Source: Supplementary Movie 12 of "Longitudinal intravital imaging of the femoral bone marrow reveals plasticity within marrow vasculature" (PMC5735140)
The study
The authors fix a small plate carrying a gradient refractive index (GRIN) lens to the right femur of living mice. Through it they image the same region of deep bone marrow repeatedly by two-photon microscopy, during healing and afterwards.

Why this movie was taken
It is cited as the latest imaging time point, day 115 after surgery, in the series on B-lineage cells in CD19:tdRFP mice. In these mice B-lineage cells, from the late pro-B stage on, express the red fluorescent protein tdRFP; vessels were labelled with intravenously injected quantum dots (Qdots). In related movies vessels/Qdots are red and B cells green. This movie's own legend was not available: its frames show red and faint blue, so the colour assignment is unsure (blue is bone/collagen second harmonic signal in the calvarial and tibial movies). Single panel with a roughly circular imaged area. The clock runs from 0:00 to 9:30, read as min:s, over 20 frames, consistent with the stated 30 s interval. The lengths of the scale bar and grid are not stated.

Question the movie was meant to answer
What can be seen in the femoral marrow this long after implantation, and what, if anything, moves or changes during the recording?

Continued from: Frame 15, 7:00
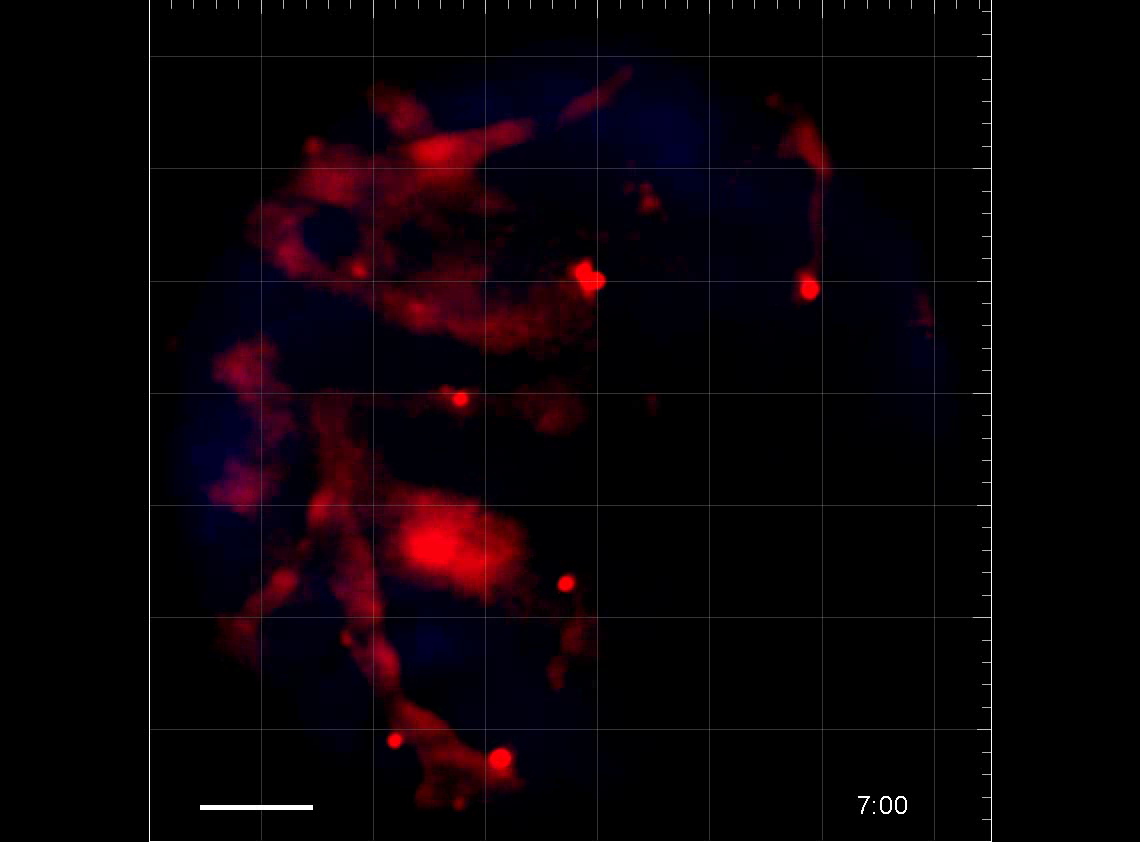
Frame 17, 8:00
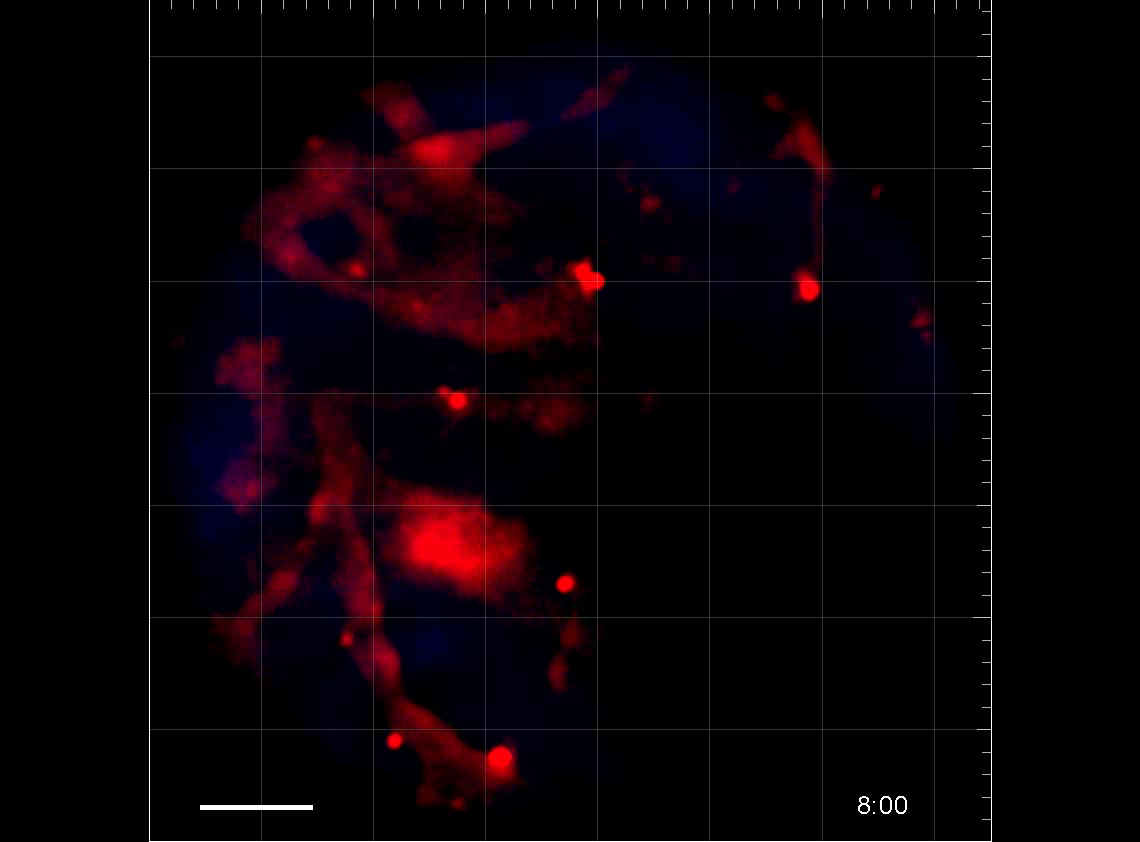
The looped sinusoid stays open, and its two unlabelled islands separate clearly again. The second island, partly filled at 7:00, darkens at 7:30 and is rounder and sharper by 8:00, with labelled plasma firmer in the strand between the two. That filling was therefore temporary. The narrow gap between shoulder and outer arm persists at 7:30 and is bridged by 8:00, while the segment below the lower compact body thins to beads. The interruption in the upper thin vessel widens at 7:30 and does not refill. Reversible changes fit marrow shifting in depth, with passing blood cells a possible contributor; the lasting gap needs something steadier, such as tilt or a local block.

A small spot appears at 8:00 beyond the thin vessel, exactly where the earlier body faded, and the edge spots sharpen too, so a lodged object re-entering view is likelier than a cell arriving. The isolated body's companion, present since 2:00, is brighter but no farther away, so this is not evidence of division. Body and companion have moved together by about one and a third starting widths, and both look larger and brighter, so they are probably also rising toward the best-imaged depth. The vessel-margin pair remains lodged.

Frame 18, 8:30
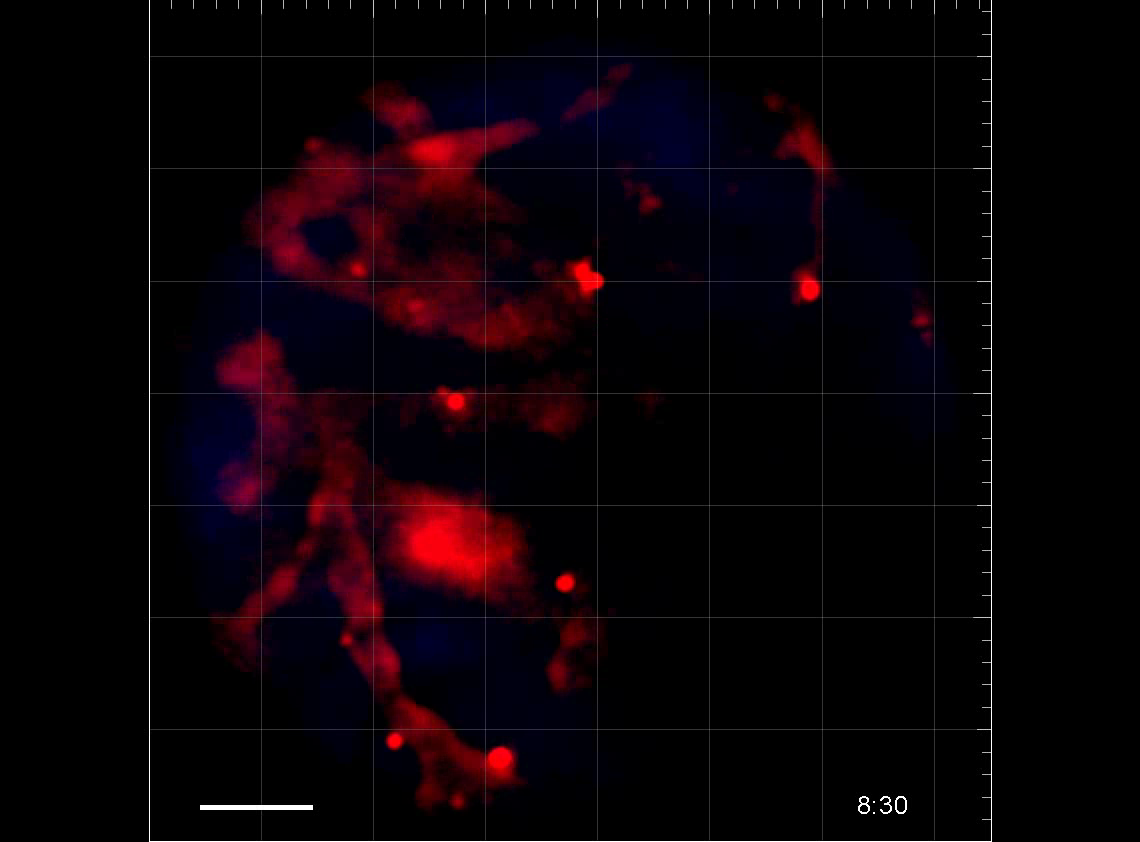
The sinusoids keep their layout, and labelled plasma strengthens across much of the bed: signal rises by about 9% in 30 seconds, with far more of it gaining than losing. Plasma encroaches on the second unlabelled island, which becomes smaller and less distinct, while the first stays open, so the clean separation at 8:00 was temporary. The two outer-edge patches broaden and join more firmly, and the beaded segment below the lower compact body widens around a darker centre. A better-placed optical section, or fuller labelled plasma, could produce such a broad gain. The upper thin vessel nevertheless stays interrupted, so its gap is not just a matter of overall faintness.

The small spot beyond the thin vessel is gone after a single frame, while the spots farther along that edge persist. They need not lie at the same depth, so a lodged object slipping out of view remains likelier than a passing cell. A body in the looped sinusoid's lower wall, visible from the start, is brightening gradually. The vessel-margin pair stays lodged, while the isolated body and its companion have moved on together, now about one and a half starting widths.

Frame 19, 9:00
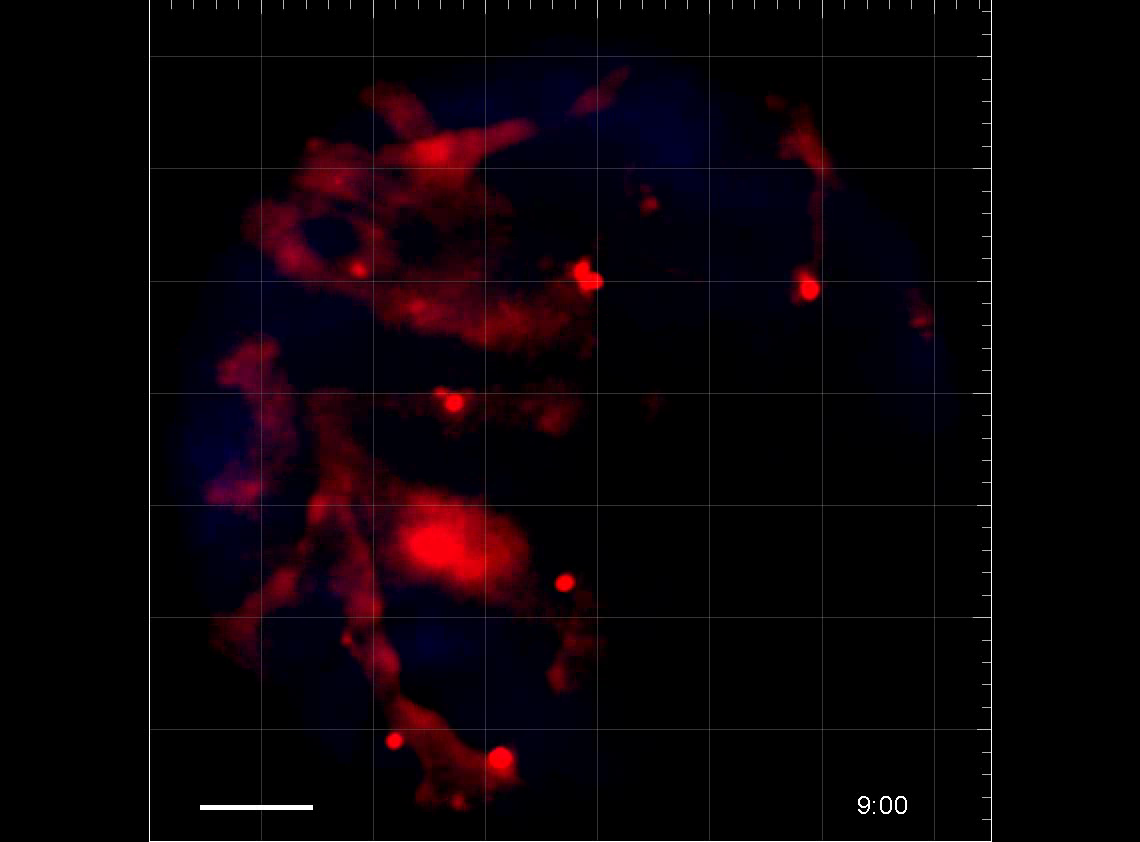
The marrow sinusoids keep their course, and the looped one again shows a configuration seen earlier. Its second unlabelled island, encroached on at 8:30, is larger and darker by 9:00, and a gap between shoulder and outer arm reopens close to where it lay at 7:00 and 7:30. This recurrence suggests fixed anatomy: shoulder and arm are probably branches at slightly different depths, sampled differently as the marrow shifts. Passing blood cells could still contribute, but would be less likely to leave the same gap repeatedly, and frames 30 seconds apart cannot resolve their transit.

Labelled plasma thins in the outer-edge patches and the segment below the lower compact body, so their broadening at 8:30 was also temporary. The upper thin vessel remains interrupted.

The body in the loop's lower wall holds position, favouring a lodged cell or Qdot-filled phagocyte. The vessel-margin pair is stationary. The isolated body has continued its one-way displacement, about one and two-thirds starting widths, with its companion more distinct but no farther away. This is the one traceable path in the field, probably slow crawling, although an obliquely placed object rising through the imaged depth could look similar.

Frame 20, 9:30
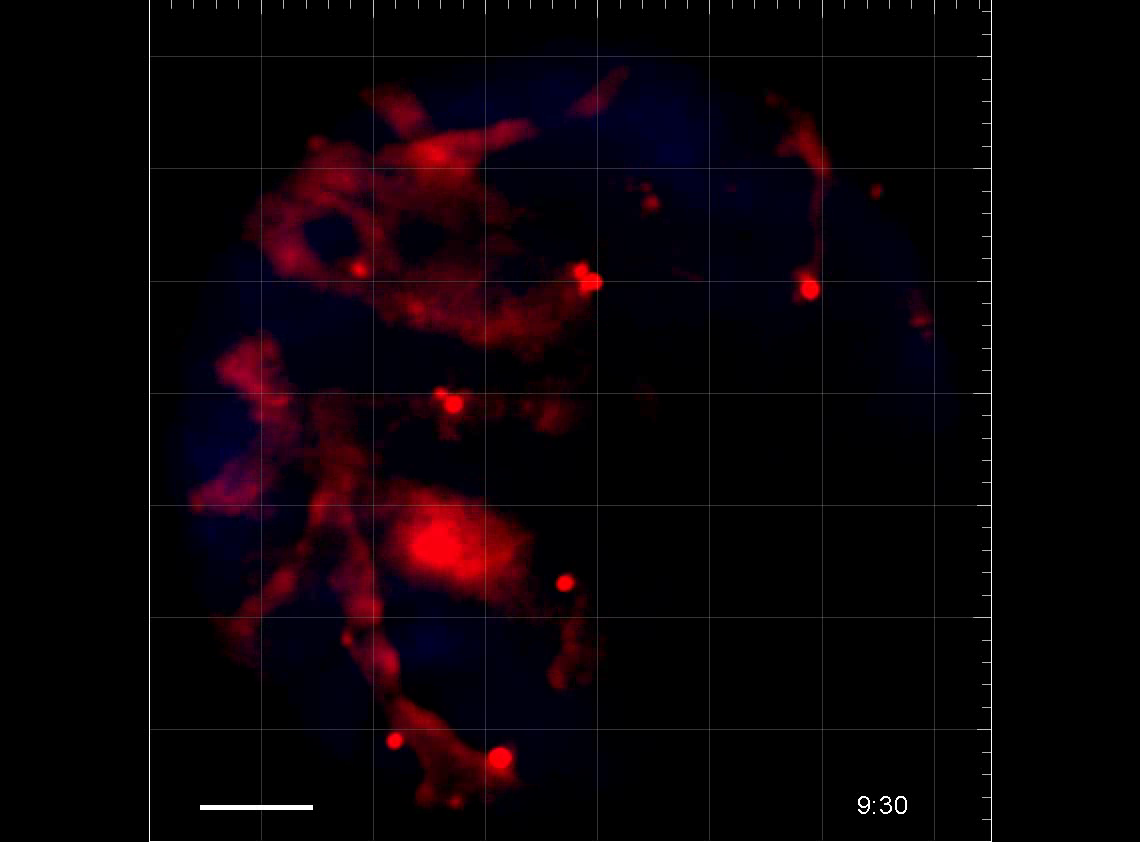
The sinusoids end the recording with the same layout they began with, so nothing here suggests vessel growth over nine and a half minutes; the one lasting change is the interruption in the upper thin vessel, whose cause is open. In the looped vessel, labelled plasma again bridges the shoulder and outer arm. The second island stays dark. The outer-edge patches brighten and spread again. Repeated closing and reopening still fits branches at different depths, with passing blood cells a possible contributor.

A small spot appears beyond the thin vessel, at the same place as at 8:00 and as when the earlier body was fading. A single lodged object dipping in and out of the imaged depth now explains these appearances better than successive passing cells.

A faint extension beneath the isolated body is stronger; a similar stub lay there at 0:00 and faded mid-recording, so it may be labelled plasma or a cell process. Body and companion have moved together by nearly twice the body's starting width, while the vessel-margin pair and the lower bright bodies remain lodged. Whether any of them are B-lineage cells or Qdot-filled phagocytes stays unresolved.

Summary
The femoral marrow still holds a branching bed of sinusoid-like vessels, probably filled with Qdot-labelled plasma, 115 days after implantation. In mouse marrow, immature B cells lie between and inside such sinusoids before entering the blood (PMC2823786). From 0:00 to 9:30 the network kept its layout. In the looped vessel the second unlabelled island opened by 3:00, never more than faintly closed on its far side, and partly refilled at 7:00 and 8:30, while neighbouring vessels gained or lost signal. Label rose broadly at 0:30 and 8:30. Marrow shifting in depth fits most of this better than remodelling. Unlabelled blood cells, described as dark shadows in vessels in this series, may also contribute.

The vessel-margin pair and most bright bodies stayed lodged. Two things changed lastingly: the isolated body between the upper and lower vessels moved steadily one way with a small companion, and the upper thin vessel lost its middle.

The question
The movie answers this partly. It clearly shows that labelled vessels and compact, cell-sized bodies can still be imaged at day 115, and that vessel layout is stable (0:00 against 9:30). Most bodies are fixed, but the isolated body shifts progressively by nearly twice its starting width while the lower bright bodies move by at most a fifth of that width, so slow crawling is likely. Other bodies and stretches of vessel come and go, probably mainly by changes in depth.

The movie does not establish which bodies are B-lineage cells, because no separate B-cell signal is shown. In the day-90 movie of this series, where B cells and Qdots are displayed separately, some equally compact, intense bodies carry Qdot signal with almost no B-cell signal and persist for 43 minutes. Liver phagocytes and sinusoidal endothelium take up injected Qdots within 30 minutes (PMC4168844), so Qdot-filled cells are a serious alternative here. Nor does the movie show flow, healing or normal B-cell behaviour, and without a stated scale it gives no absolute speed.

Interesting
1. The isolated body travels while its neighbours stay lodged. Its companion, faint from 2:00 and distinct by 6:00, keeps a constant spacing, so the two move as a unit. Both also grow brighter and larger, so they may be rising in depth as well. They could be a crawling B-lineage cell or a Qdot-laden phagocyte. I am fairly confident of the displacement, less of crawling, and not of identity. Spectrally separated vessel dye and three-dimensional tracking would test all three.

2. The upper thin vessel is continuous through 3:00, thins from 3:30, is fully interrupted by 5:30 and never recovers, even when label rises elsewhere at 8:30. A lodged blood cell or local narrowing could exclude plasma, but tilt of the tissue is equally possible. I am confident of the gap but not of its cause; fast volumetric imaging with labelled blood cells and endothelium would help.

3. The body beyond the thin vessel is bright at 0:00, gone by 1:30, bright from 2:00 to 4:00, faded by 5:00, and faint at 8:00 and 9:30. Whenever it is equally dim it lies at nearly the same place, so it shows no net travel. One lodged object at the margin of the imaged depth is the simplest reading. My confidence is moderate; a deeper image stack would settle it.

